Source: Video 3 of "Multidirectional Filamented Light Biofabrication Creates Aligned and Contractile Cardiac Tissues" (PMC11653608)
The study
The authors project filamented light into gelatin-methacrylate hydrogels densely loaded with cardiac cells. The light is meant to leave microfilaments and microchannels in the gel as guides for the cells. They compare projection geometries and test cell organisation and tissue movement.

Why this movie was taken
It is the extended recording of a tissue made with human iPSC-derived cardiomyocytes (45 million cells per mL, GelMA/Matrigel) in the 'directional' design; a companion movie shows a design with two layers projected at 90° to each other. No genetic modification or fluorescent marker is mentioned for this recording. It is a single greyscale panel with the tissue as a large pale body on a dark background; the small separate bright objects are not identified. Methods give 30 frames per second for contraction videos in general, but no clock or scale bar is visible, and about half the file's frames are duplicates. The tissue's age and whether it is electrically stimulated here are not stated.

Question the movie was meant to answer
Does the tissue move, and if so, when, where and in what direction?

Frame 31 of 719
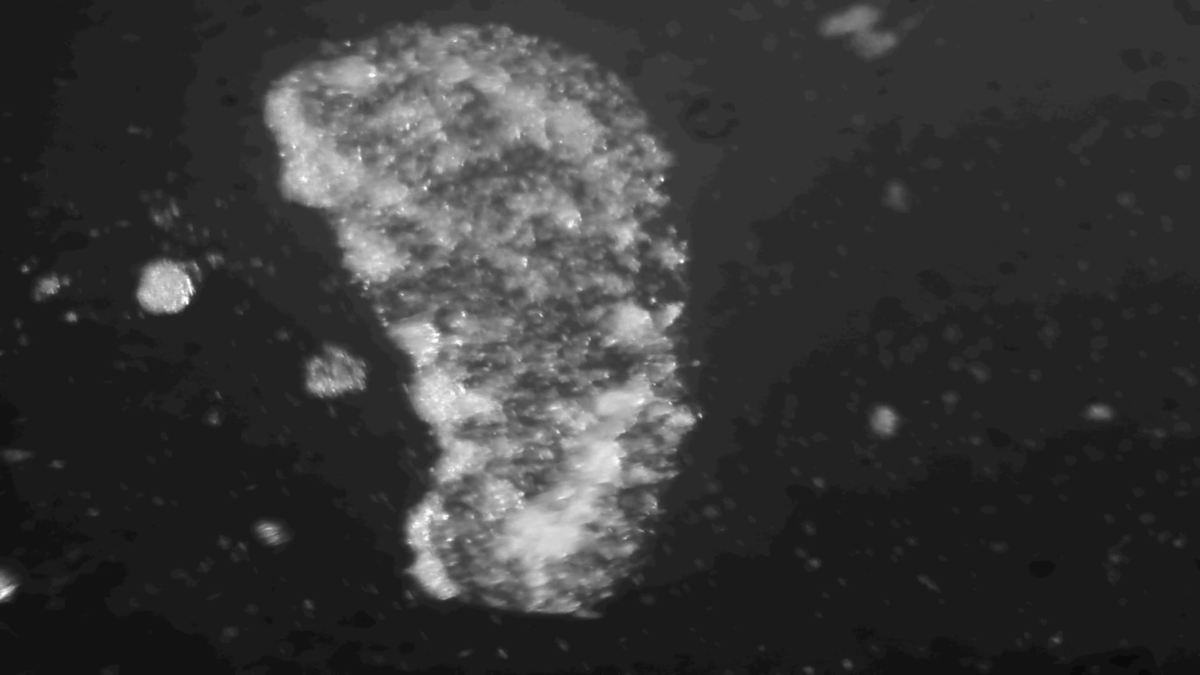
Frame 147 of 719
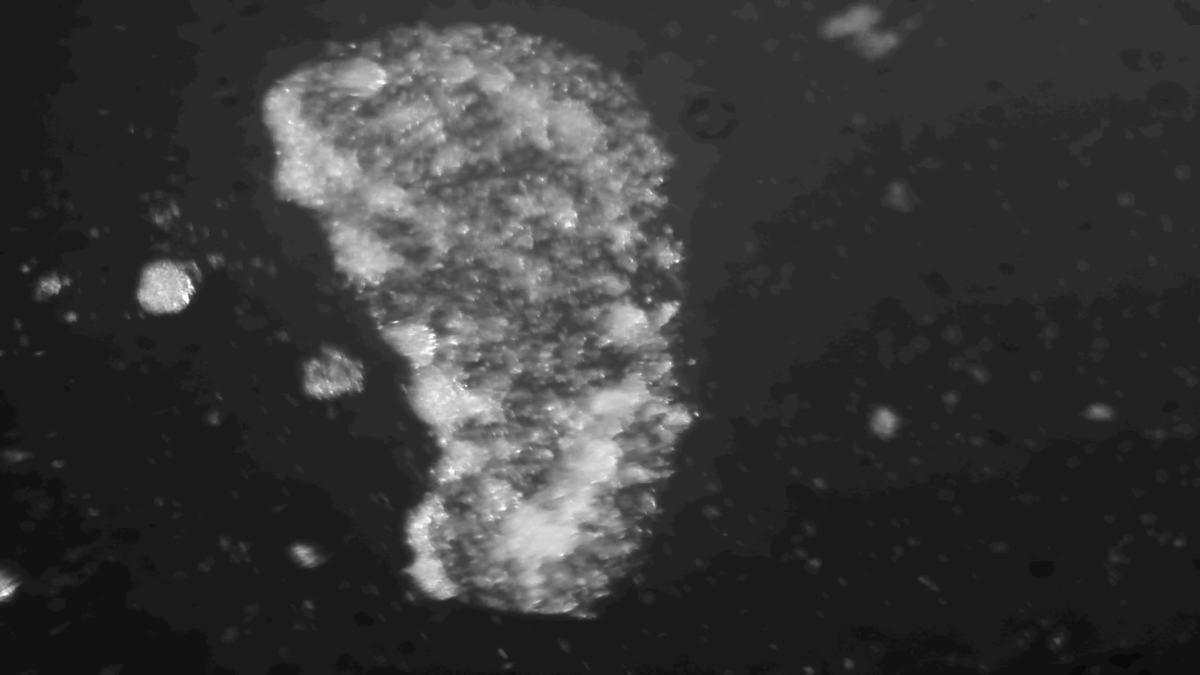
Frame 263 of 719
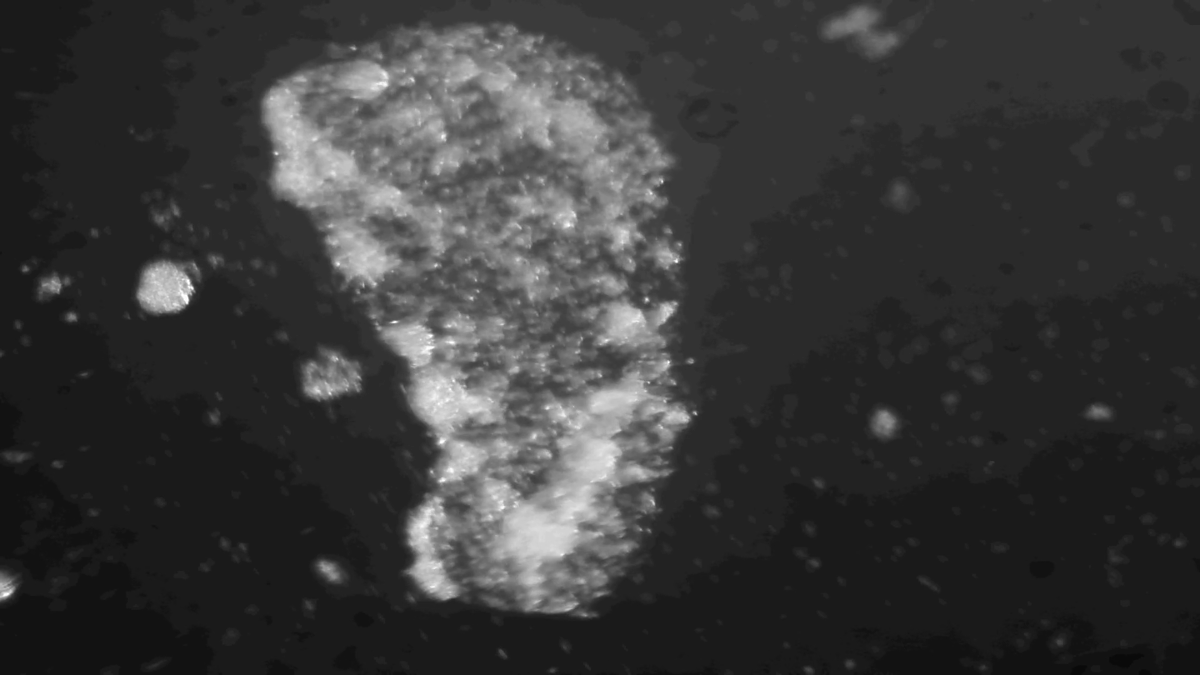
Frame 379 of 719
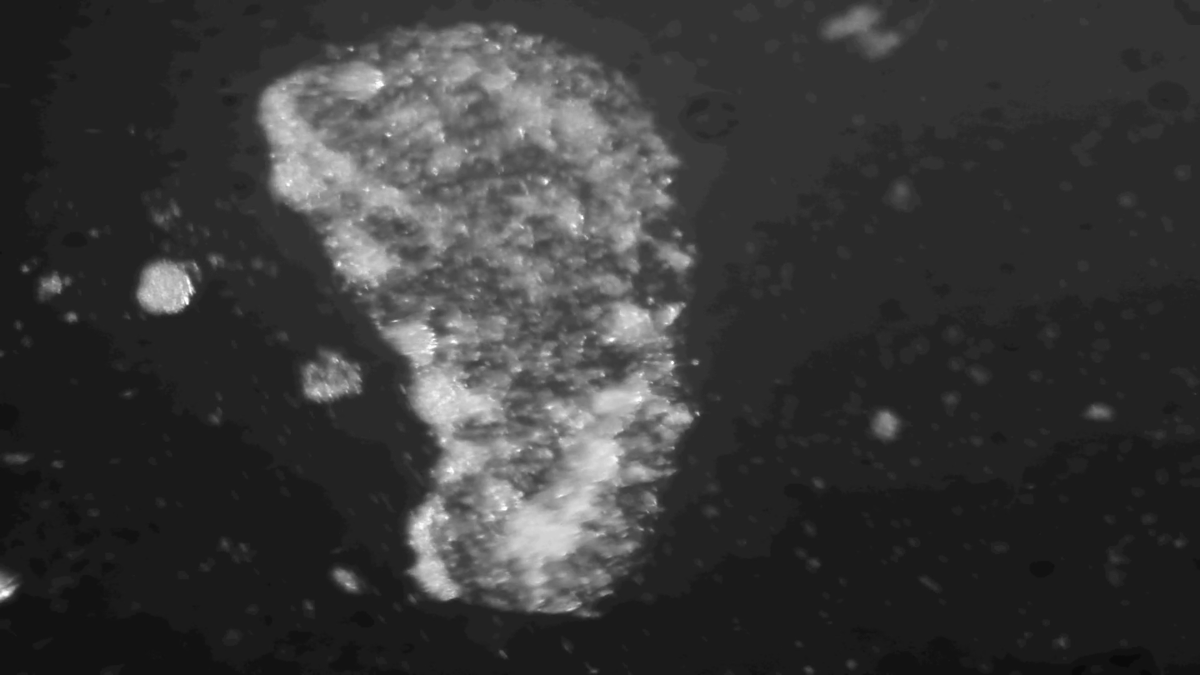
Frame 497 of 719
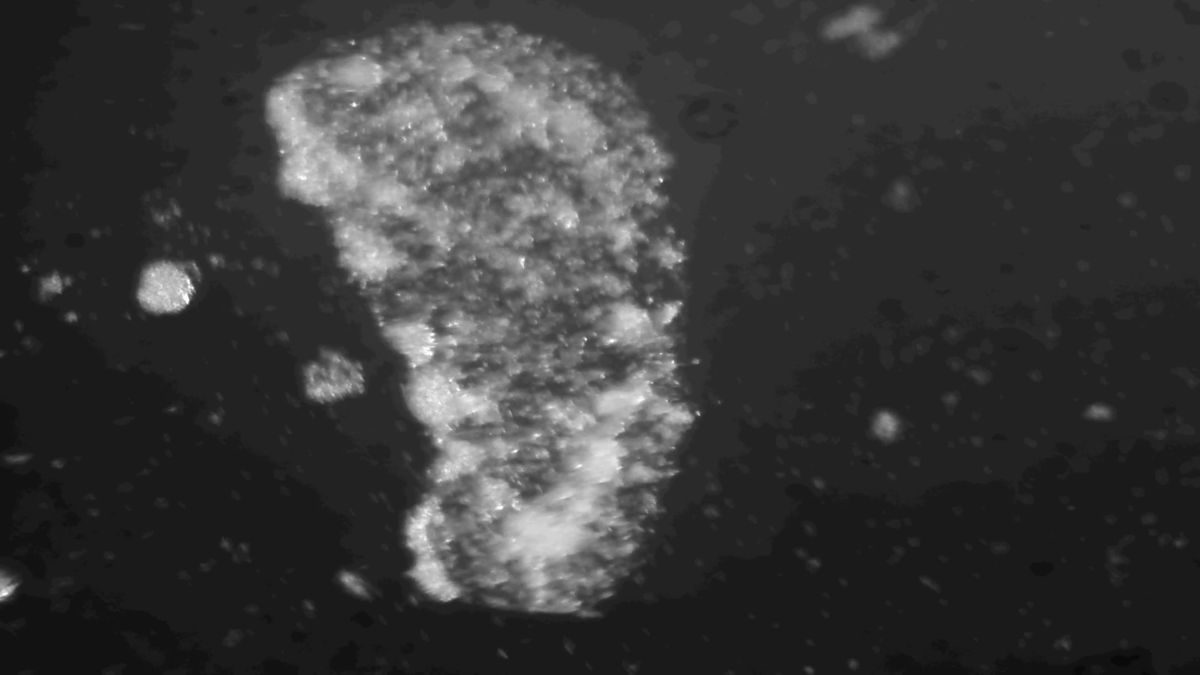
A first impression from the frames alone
The two halves behave like weakly coupled oscillators with bounded phase wander. The noted lags imply that the broad half's interval is longer than the narrow half's by roughly 0.4 frame per beat until about frame 405, and shorter by about 0.5 frame per beat afterwards. Two uncoupled pacemakers with fixed, different rates would keep drifting apart and eventually slip a beat. Here the offset grows, stops and reverses with no slip. That suggests restoring coupling, electrical or through stretch, or a slow change in conduction under one driver. Stretch feedback through the shared gel is a guess. The record holds only one out-and-back excursion.

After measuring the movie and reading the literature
Tissue's two halves beat with a wandering delay
In one small engineered piece of human heart muscle, the broad end contracts clearly later than the narrow end on 18 of 24 beats and about together with it on the other 6, by a delay that wanders up to about a fifth of a second (if the file runs at 30 frames per second) without either end missing a beat; why it wanders is untested.

What is missing comes first. The test for a restoring pull between the halves, which the 'coupled oscillators' reading needs, was not significant (p=0.22). No longer record, electrical map or coupling block exists for this tissue. The cause of the wandering delay is untested.

What is seen is solid, in one tissue. With strain measured separately in each half, both halves beat 24 times with no slip. The broad half is clearly later than the narrow half on 18 of 24 beats. On the other 6 the lag is below 1.1 file frames, too small to order; the broad half is never clearly first. The lag starts near half a frame, peaks at 6.0 frames near frame 404 and ends at 0.9. Sampling error is about 0.3 frame, and subregions of the broad half differ by 0.6. The peak is visible directly at frames 405-409. If 30 fps applies it is about 0.2 s, but beat spacing differs by about 6% between this file and Video 5, so seconds are approximate.

The first reader's endpoints and turning point are right. The single smooth excursion is not: the lag is 1.1 at frame 288 and 4.4 one beat later.

Some link between the halves is likely, since independently shuffled intervals usually wander further (p=0.015-0.04). I slightly prefer a narrow-end driver and a poorly coupled follower. Narrow interval changes appear in the broad half on the same beat (r=0.48), more than simulated gently corrected clocks give. This is weak: uneven frame sampling would raise that correlation, the absence of feedback on the narrow rhythm is a null result from 23 intervals, and one regression slope is compatible with either model.

Space argues the other way. The top of the broad half shortens before its waist side on 23 of 24 beats, with one tie. A wave entering through the waist should not do that, unless stretch hides shortening there. But the left edge is equally late and the right edge shows little order, so two waves meeting at the waist is not shown either.

Video 5 seems to be the start of the same recording and shows the same early growth, so it is no independent repeat. The twisting tissue shows no split; the calcium movies could not decide. The paper notes asynchronous cells in general, and Figure 5B shows one instant of this tissue, without timing. The nearest paper I opened describes two heart-cell networks on a weak fibroblast bridge, with delays and lost and regained synchrony. What remains new is one example in a printed human tissue.

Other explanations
1. Two pacemakers, one per domain, entrained mutually or one way (first reader's view): about 33%. For: top of the broad half before its waist side on 23 of 24 beats; ends nearly together on 6 of 24. Against: restoring test p=0.22; same-beat transfer of interval changes; the broad half's left edge is as late as the waist (4.5 or more frames at low lag) and its right edge shows little order (0.2-1.3), so the late region is not simply the waist. A strongly reset broad pacemaker cannot be told from a follower.
2. Field pacing near 1 Hz with variable local capture: about 8%. For: 29.2 frames is 0.97 s at 30 fps; Methods use 1 Hz. Against: both halves should fire together; narrow intervals scatter 27.3-30.9. Stimulation of this clip is not stated.
3. Uncoupled pacemakers of matching rate: about 5%. Against: a check nulls, p=0.015-0.04; but 24 beats are few.
4. Mechanical masking by stretch at the waist: likely contributes in bands y=240-360; cannot readily shift the whole broad half, far edge included, by several frames between beats. Stretch-mediated entrainment is untested.
5. Sampling or dropped frames: below 3% for the lag itself, since both halves share frames; a real concern for the interval statistics.

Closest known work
NEAREST: PMC3123623 (opened): two cardiomyocyte networks bridged by a fibroblast. Same: two beating groups on a weak link, added delay, fluctuating intervals, sometimes losing and regaining synchrony. Differs: few cells on a chip, delays of about 1-11 ms. Left as new: only that a wandering delay of up to about 0.2 s, with 0 slips in 24 beats, occurs inside one light-printed 3D human tissue.
PMC517946 (opened): rat myocytes joined by microchannels; one cell stops, then follows the other. Same: leader-follower. Differs: onset of synchrony, not a wandering delay.
PMC6610482 (opened): hiPSC atrial-like sheets with a narrow isthmus opening to a wide area; conduction delay and block at fast pacing, worse with fibroblasts. Same: human iPSC cells, narrow-to-wide shape. Differs: 2D, paced at several Hz, voltage mapping.
PMC8313529 and PMC8178324 (abstracts only): mechanical communication between aggregates; interval rule in clusters.

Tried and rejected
Raw motion energy per half: contaminated by dragging; replaced by regional strain. PCA of displacements: mixed regions and the quiver axes were swapped, so not used. Longitudinal strain: small and noisy. Recovery-time correlation (r=-0.68) as evidence for rate-dependent conduction: rejected, because shared timing terms create it; simulated independent wander gives medians -0.42 to -0.55 with 95% ranges reaching -0.72 to -0.80. Significant restoring drift: not reached, p=0.22. Debris as a clock for dropped frames: too slow and moved by the beat. Video 7 calcium lag: too motion-contaminated. My first wording 'the narrow half always leads' was narrowed to 18 of 24, because 6 lags are within reach of the error and Video 5 gives zero or slightly negative values on two beats.

